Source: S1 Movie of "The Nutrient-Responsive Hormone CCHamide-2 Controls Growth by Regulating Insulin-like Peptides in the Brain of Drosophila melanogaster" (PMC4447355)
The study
The authors examine the peptide CCHa2, made in the fat body and gut of Drosophila melanogaster larvae, and its G protein-coupled receptor, and ask what part they play in growth and in the brain's insulin-producing cells (IPCs).

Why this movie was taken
It is the wild-type brain with CCHa2; companion movies show a receptor mutant with CCHa2 and wild-type brains with ghrelin or nociceptin. A late third-instar brain (dilp2-GAL4/UAS-GCaMP6s) was dissected, the ring gland and imaginal discs removed, and the brain tethered in PBS. The calcium sensor GCaMP6s (brighter when calcium rises) is expressed in the IPCs, which lie in bilateral clusters in the anteromedial brain hemispheres. Peptide was pipetted into the bath to 10⁻⁹ M. Single panel, spinning-disc confocal, 20x objective, intensity shown in pseudocolour (apparently dark/blue low, white high). Acquisition was 250 ms per frame; the movie has 240 frames, but its real interval and the frame of peptide addition are not stated. No clock or scale bar is visible in the first and last frames.

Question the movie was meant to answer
Does the calcium signal in the IPCs of an isolated brain change when CCHa2 is added to the bath, and if so, when and in which cells?

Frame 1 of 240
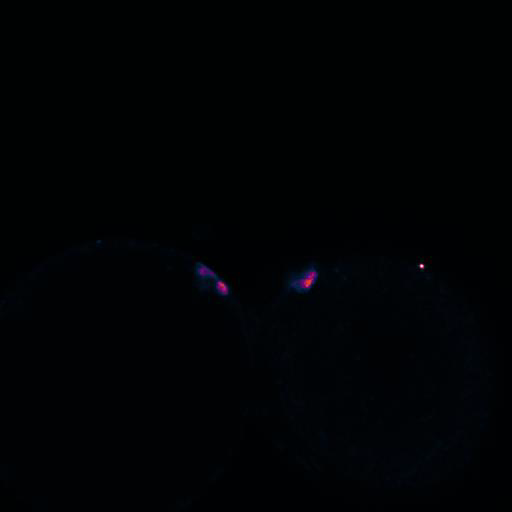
The insulin-producing cells (IPCs) sit as paired neurosecretory clusters at the anteromedial edges of the two brain hemispheres, whose outlines are only just visible here. From other work, each larval cluster has about seven neurons that make insulin-like peptides such as Dilp2 and send axons toward the heart and ring gland. When they are excited, calcium rises and drives release of peptide-filled vesicles into the hemolymph, which promotes growth. Their activity is tuned by nutrient signals, some relayed by hormones from the fat body and gut.

Dissection has removed those two sources of CCHa2, along with the ring gland, so peptide can be supplied through the bath. The brain is not wholly free of it, because some forty neurons of the larval central nervous system also contain CCHa2; larval brain is rich in receptor mRNA (PMC3788761). If the IPCs carry the receptor, a G protein-coupled pathway could raise their calcium through internal stores or membrane channels; with the brain circuitry left in place, an indirect route through other neurons is also possible.

At the start, both clusters show low to intermediate GCaMP6s signal, strongest in one medial cell body on one side and a compact group on the other, with dimmer neighbours. This is probably a resting state, but uneven sensor expression or depth in the optical section could equally produce the differences, so one frame cannot identify active cells. It serves as the reference for each cluster.

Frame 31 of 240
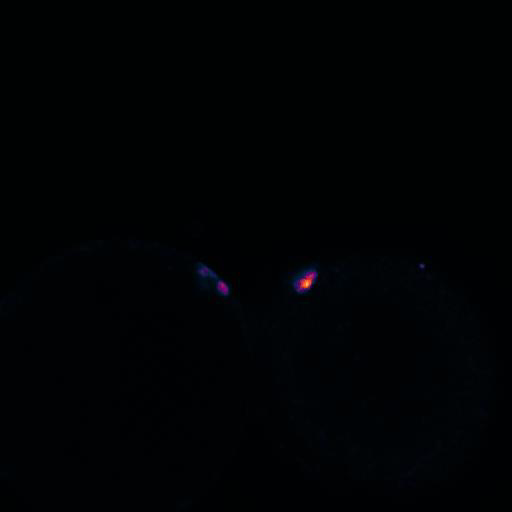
The IPCs of the two hemispheres begin to diverge: calcium appears to climb in the compact cluster, while the opposite cluster drifts slightly down. GCaMP6s in the compact group is near its starting level at first, then brightens steadily in its central and midline-side cell bodies, while its part farther from the midline hardly changes. Across the midline, the medial and lateral cells both fade over the first dozen frames and then hold level.

A slow one-sided ramp is unlike a sharp, shared calcium spike. It is probably spontaneous activity in a few IPCs: a loose particle beside the brain stays still throughout, so nothing yet shows the bath being stirred by a pipette, although peptide already present cannot be strictly excluded. The fading cluster probably shows sensor bleaching, since the surrounding brain tissue fades over the same frames. Because the bright cluster also changes outline slightly, a small focus shift could contribute to its rise. I would treat this interval as the likely baseline rather than a CCHa2 response.

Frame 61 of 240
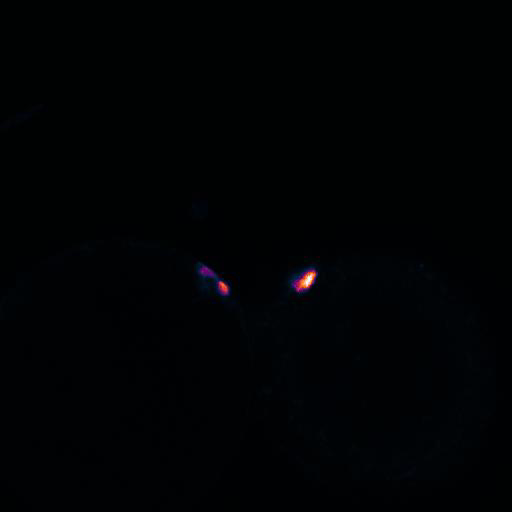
The bath is disturbed early in this interval, and the IPCs turn from a slow ramp to abrupt calcium transients. Around frame 34 the loose particle beside the brain is swept from its place, and it later settles and drifts elsewhere. The companion recordings show brief jolts at similar frames, so this is probably when the peptide is pipetted in, though no label confirms it.

Within about two frames GCaMP6s in the compact cluster surges, chiefly in the part farther from the midline. It then loses about half its signal for a single frame before recovering, a dip more like a momentary focus shift than real calcium clearance. One frame after that first surge the medial cell, its lateral neighbours and a faint midline spot all step up. Further compact-cluster surges follow, the largest near frame 47, which the medial cell shares before falling back; both are rising again at the current frame. The lateral cells follow the medial cell with smaller changes.

Bursts of firing with calcium entry, or pulsed store release, could produce this pattern. Transients that outlast the disturbance fit CCHa2 beginning to excite the IPCs, directly or through other neurons. The stirring itself, a lasting small change of focus, and spontaneous bursting remain possible contributors.

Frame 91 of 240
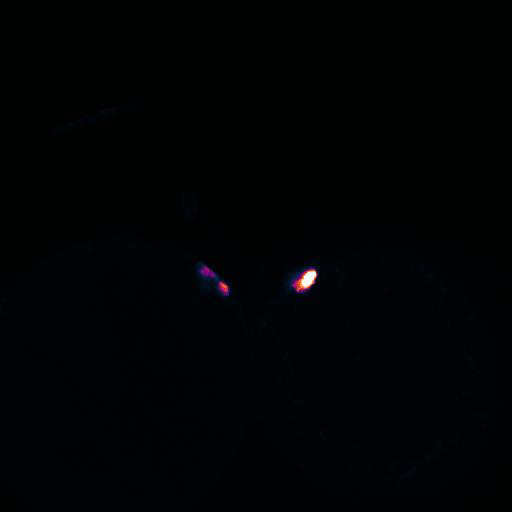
The IPCs now produce larger, repeated calcium transients, which the two hemispheres share only in part. After a partial lull, GCaMP6s in the compact cluster jumps near frame 75 until much of it saturates the display, falls part-way, then surges several more times, including at the current frame. Its part farther from the midline flares most while the midline side stays intermediate, so probably only some of its cells are strongly active. Across the midline, the medial cell barely answers the largest surge, but its own brief burst near frame 81 coincides with the next one, and a smaller rise near frame 88 matches another; it misses the latest. The lateral neighbours rise faintly with the medial cell.

The hemispheres therefore look loosely coupled, with a drive that some cells answer and others skip. A steady stimulus could push each cell toward firing while its own threshold decides which bursts it joins, with fast rises from calcium entry or store release and partial falls as calcium is pumped out. The stronger bursts, coming after the bath was disturbed, fit CCHa2 exciting the IPCs, directly or through other neurons, but escalating spontaneous activity is not excluded. Because the display saturates, successive peaks cannot be ranked.

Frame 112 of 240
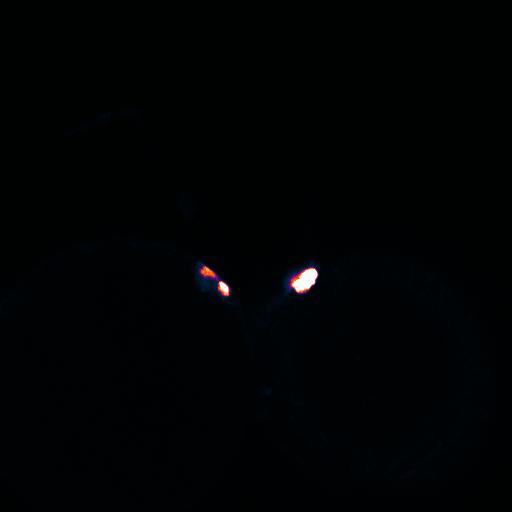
The IPCs of both hemispheres now raise calcium together, in the broadest activation so far. Before this, the compact cluster surged repeatedly, and the medial cell joined with one clear rise and then smaller ones. Within two frames of the next lull, GCaMP6s saturates across nearly the whole compact cluster, including its dim midline side, and over part of the medial cell, while the lateral cells beside it brighten more than in any earlier burst.

This recruitment of quieter cells strengthens the case for shared drive. Common synaptic input, or CCHa2 pushing many IPCs past threshold at once, could explain it; spontaneous synchrony remains possible. The faint brain outlines do not brighten comparably, arguing against a lamp change. A thin process running from the compact cluster toward the midline also brightens, and the faint midline spot between the hemispheres jumps with the cell bodies. These are probably IPC neurites with raised calcium, as expected if excitation spreads toward release sites. Scattered light could feed the process close to the bright somata, but explains the distant spot less easily. The line leading from the opposite cluster was present from the start and hardly changes, so it is probably the brain's edge rather than an active neurite.

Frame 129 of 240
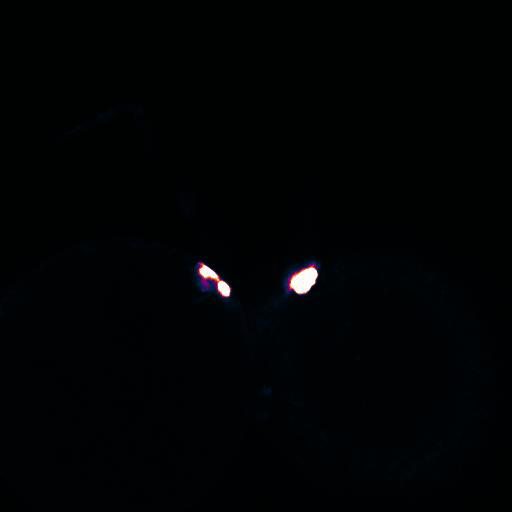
The IPCs enter a stronger, more sustained shared activation, with calcium building in both hemispheres and more cells joining. First the compact cluster and the medial cell partly relax while the lateral cells go on brightening, peak later and then drop, so each cell still keeps some timing of its own. From that trough all three climb together over several frames until GCaMP6s saturates in the medial cell, the lateral cells and nearly the whole compact cluster. A dim neighbour deeper in the lateral group also brightens, probably another recruited IPC, although scatter from the saturated cells may add to it.

Even at the trough much of the compact cluster stayed bright, so new calcium arrives before the last load is cleared; GCaMP6s's slow decay would exaggerate this summation. A persistent excitatory drive layered on individual rhythms fits better than isolated spontaneous bursts. CCHa2 acting through its receptor is a plausible source, but these frames cannot separate direct action on IPCs from relayed input.

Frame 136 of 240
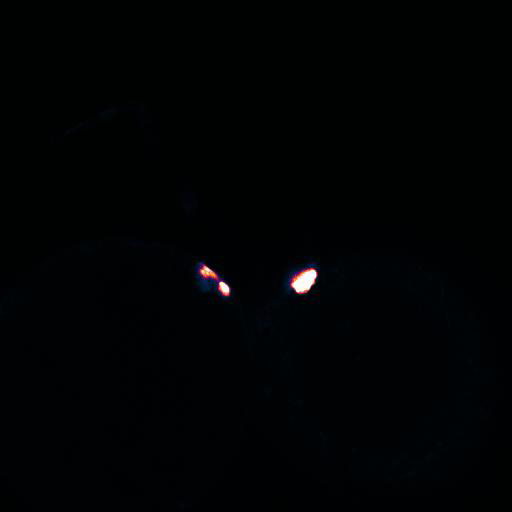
The IPCs hold the shared calcium load for several frames and then begin to clear it, at different apparent rates. GCaMP6s stays saturated in the medial cell, lateral cells and compact cluster at first; then the lateral cells lose signal, slightly at first and clearly by the current frame. The medial cell shrinks to a smaller saturated core, and the compact cluster recedes mainly along its dim midline side. The deeper neighbour fades along with the lateral cells, so it may share their activity or simply catch their scatter. The compact cluster's faint process and the midline spot dim too, consistent with calcium falling in the neurites.

Firing has probably slowed, letting pumps and exchangers outpace calcium entry or release. The plateau need not mean sustained firing: calcium could already have been falling above the display ceiling, and cells with smaller loads would drop into view first. The lateral cells' early exit may therefore reflect a lower peak rather than faster clearance. A pause between bursts under continuing CCHa2 drive fits, but so does spontaneous cycling.

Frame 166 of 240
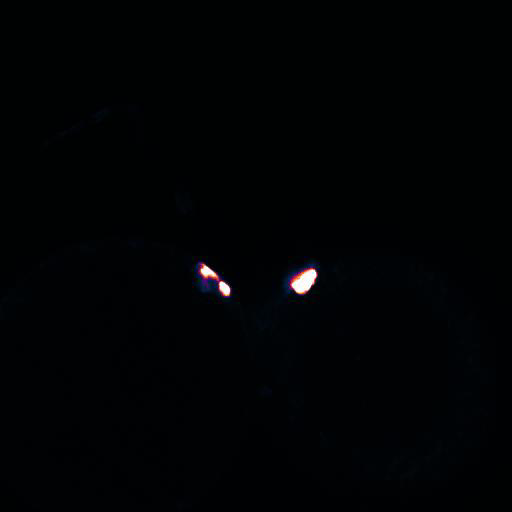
The IPCs abandon the clearance seen at the last note, but their calcium keeps cycling, and one trough is the deepest since the strong activation began. GCaMP6s returns to the lateral cells within two frames and builds again. Then, near frame 148, all groups fall together: the lateral cells drop well below saturation, the medial cell keeps only a small saturated core and the compact cluster's saturated area shrinks by more than half. Within about three frames they recover together. Later the hemispheres part company, as the compact cluster dips twice, most clearly near frame 164, while the lateral and medial cells stay high.

A joint trough and quick joint recovery suggest a common pause in drive, after which calcium entry or store release again outpaces removal; the compact cluster's later dips show that some control stays local. The brain outlines do not fade with the cells, which argues against a lamp or general focus change. Recovery to a high level after so deep a pause fits prolonged stimulation by CCHa2 rather than one decaying burst, but does not prove it. The lateral group's deeper neighbour rises and falls with the lateral cells, so it may be recruited with them or catch their scatter. The compact cluster's faint process shows best near its surges, supporting calcium elevation in IPC neurites; insulin release itself is not visible.

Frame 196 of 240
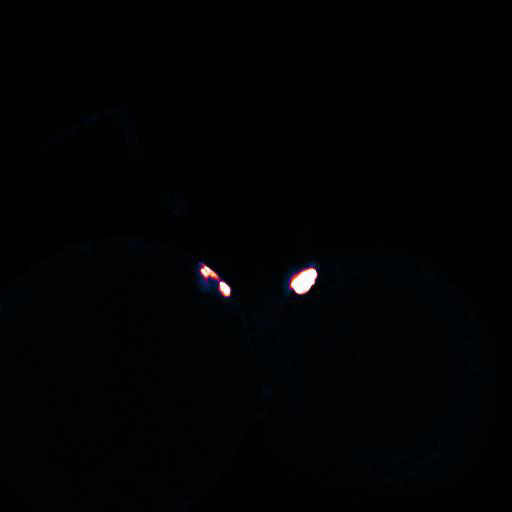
The IPCs sustain the high-calcium state, and all three main groups now cycle on top of it, largely in step across the midline. GCaMP6s in the lateral cells dips three times, near frames 175, 182 and 195, and the medial cell's saturated area shrinks and regrows with them. The compact cluster dips at nearly the same times, losing roughly a third of its saturated area before each recovery. The match is not exact: in the first dip the compact cluster starts to recover while the lateral cells stay low for several more frames. By the current frame all are just turning up from the third dip.

The brain outlines do not fade with these dips, so a lamp or general focus change is a poor explanation. Shared input or electrical coupling could pause firing or store release in both hemispheres, with each cell's own recovery adding the offsets. The lateral cells probably carry smaller calcium loads and so fall below the display ceiling more visibly; similar dips in the other groups show mainly at their margins. The deeper neighbour dims and brightens with the lateral cells. Such a persistent elevation fits lasting CCHa2 receptor signalling with rhythmic firing on top, although the recording alone cannot assign the cause.

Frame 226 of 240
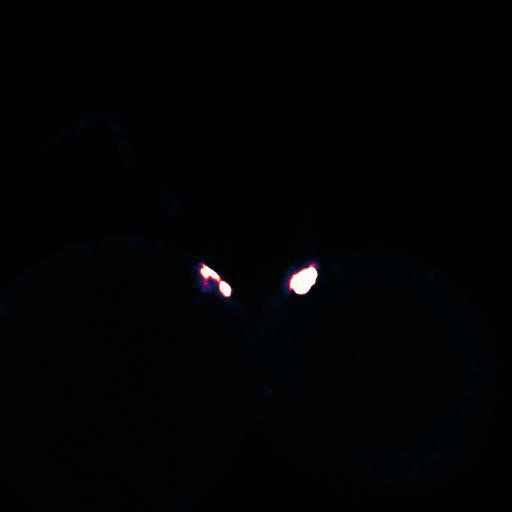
The IPCs of both hemispheres spend most of this interval on a high-calcium plateau, interrupted by one clear shared pause. The lateral cells, low at the last note, saturate again within a frame, and the compact cluster's saturated area expands with them. Near frame 206 the compact cluster dips by itself while the lateral cells hold. Near frame 215 GCaMP6s falls in all the groups together: the lateral cells lose most of their saturated area, the compact cluster about a quarter of its own and the medial cell about a third. They recover within a few frames and then stay high, with only small wavering, to the current frame.

The IPCs thus keep the earlier mix of shared and local pauses, but spend longer near the ceiling between them. Calcium entry or store release is probably resuming before pumps can clear the previous load, although changes above the display ceiling are hidden. The deeper neighbour again follows the lateral cells and gains signal overall, so it may be weakly recruited, with scatter still possible. The process from the compact cluster and the midline spot dim in the shared pause and brighten afterwards, as IPC neurites carrying raised calcium would. Lasting excitation by CCHa2 fits this persistence, but its route remains unproven.

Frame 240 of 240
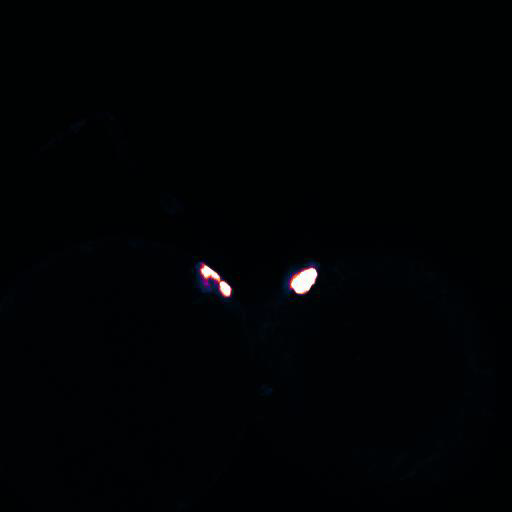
The IPCs of both hemispheres keep most of their high calcium to the end of the movie, with a modest easing that comes in steps. GCaMP6s drops together in the lateral cells, medial cell and compact cluster near frame 233, partly recovers, and dips again shortly before the end. By the last frame the lateral and medial cells have smaller saturated areas, and the compact cluster's margin has receded, mostly on its dimmer midline side. The compact cluster's faint process weakens, while the midline spot dips briefly and returns to about its earlier level. The deeper neighbour falls and rises with the lateral cells. These are probably further pauses in shared drive, in which calcium removal briefly outpaces entry or release; bleaching would not produce the rebounds, and changes above the display ceiling are hidden.

Compared with the start, more IPCs are now bright and none of the main ones has returned to its reference level. That persistence fits lasting excitation by CCHa2 through its receptor. This movie alone cannot exclude slowly building spontaneous activity, nor separate direct action on IPCs from relayed input; the receptor-mutant companion tests whether the receptor is needed.

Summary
Insulin-producing cells (IPCs) turn nutrient signals into insulin release: excitation raises their calcium, which drives vesicle release. CCHa2, made by fat body and gut, is a candidate signal, supplied here through the bath. Times are given as frames because the true interval is unknown; if frames ran continuously at 250 ms, the movie would last about 60 s.

At frame 1, IPCs in both hemispheres show low to intermediate GCaMP6s signal, and only the compact cluster ramps slowly to frame 31. Around frame 34 a loose particle is swept away from the brain, probably by the pipetted peptide; the compact cluster surges by frame 36 and the opposite cells step up at frame 37. Larger, partly shared transients follow to frame 91. At frames 111–112 both hemispheres rise sharply together and quieter cells join; a stronger activation peaks near frame 129. The high state then lasts to frame 240 but cycles throughout, with shared dips near frames 136, 148, 181, 195 and 215, roughly every 8 to 20 frames. This looks like persistent excitation with a partly common rhythm. Insulin release was not visible.

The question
The movie largely answers this, by inference about timing. IPC calcium clearly changes: signal in both clusters is far above its early level at frame 129 and still high at frame 240. The probable addition, near frame 34, comes just before the first transients, about 75 frames before the broad rise. All groups take part, the compact cluster most strongly at first; individual IPCs cannot be counted reliably.

The companions, one brain each, show jolts at similar frames without this response. In the receptor mutant given CCHa2, and in wild type given nociceptin, both clusters stay near or fall below their pre-jolt level. With ghrelin one cluster changes little until about frame 200, then roughly doubles on the display by the end while the other stays low, so late rises can occur without CCHa2. Stirring alone is thus an unlikely cause, and the contrast supports a need for the receptor. The addition frame is not labelled, display saturation hides peak sizes, display ranges may differ, and direct and relayed action on IPCs cannot be separated.

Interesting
1. The IPCs respond unequally rather than in a simple sequence. The compact cluster surges first and most strongly; the medial and lateral cells rise and fall together from frame 37, the lateral ones more weakly until frame 111. Thresholds or receptor levels may differ, or peptide may arrive unevenly. The order is clear in this one brain; its cause is uncertain. Repeat with perfusion from alternate sides, then stain the same cells for receptor.

2. The hemispheres become more alike: their fluctuations correlate weakly before frame 75 (about 0.3) and better after frame 110 (about 0.6), while the medial and lateral cells of one cluster correlate at about 0.9. The lateral dip at frame 196 is part of a shared dip, though the compact cluster also dips alone near frames 164 and 206. Common synaptic input or electrical coupling could do this. I am fairly sure of the pattern and unsure of the mechanism. Record unsaturated traces with and without tetrodotoxin or gap-junction block, and compare peptide-free brains.

3. A midline spot far from the cell bodies appears near frame 37, brightens with the broad rise at frame 111 and then fluctuates with the IPCs, as neurites near release sites might. Confidence is moderate: distance makes scatter unlikely, but its first appearance coincides with the bath disturbance, so focus may contribute. Image a calcium-insensitive marker alongside GCaMP6s at higher magnification, and measure Dilp2 retained in terminals with the ring gland left attached.

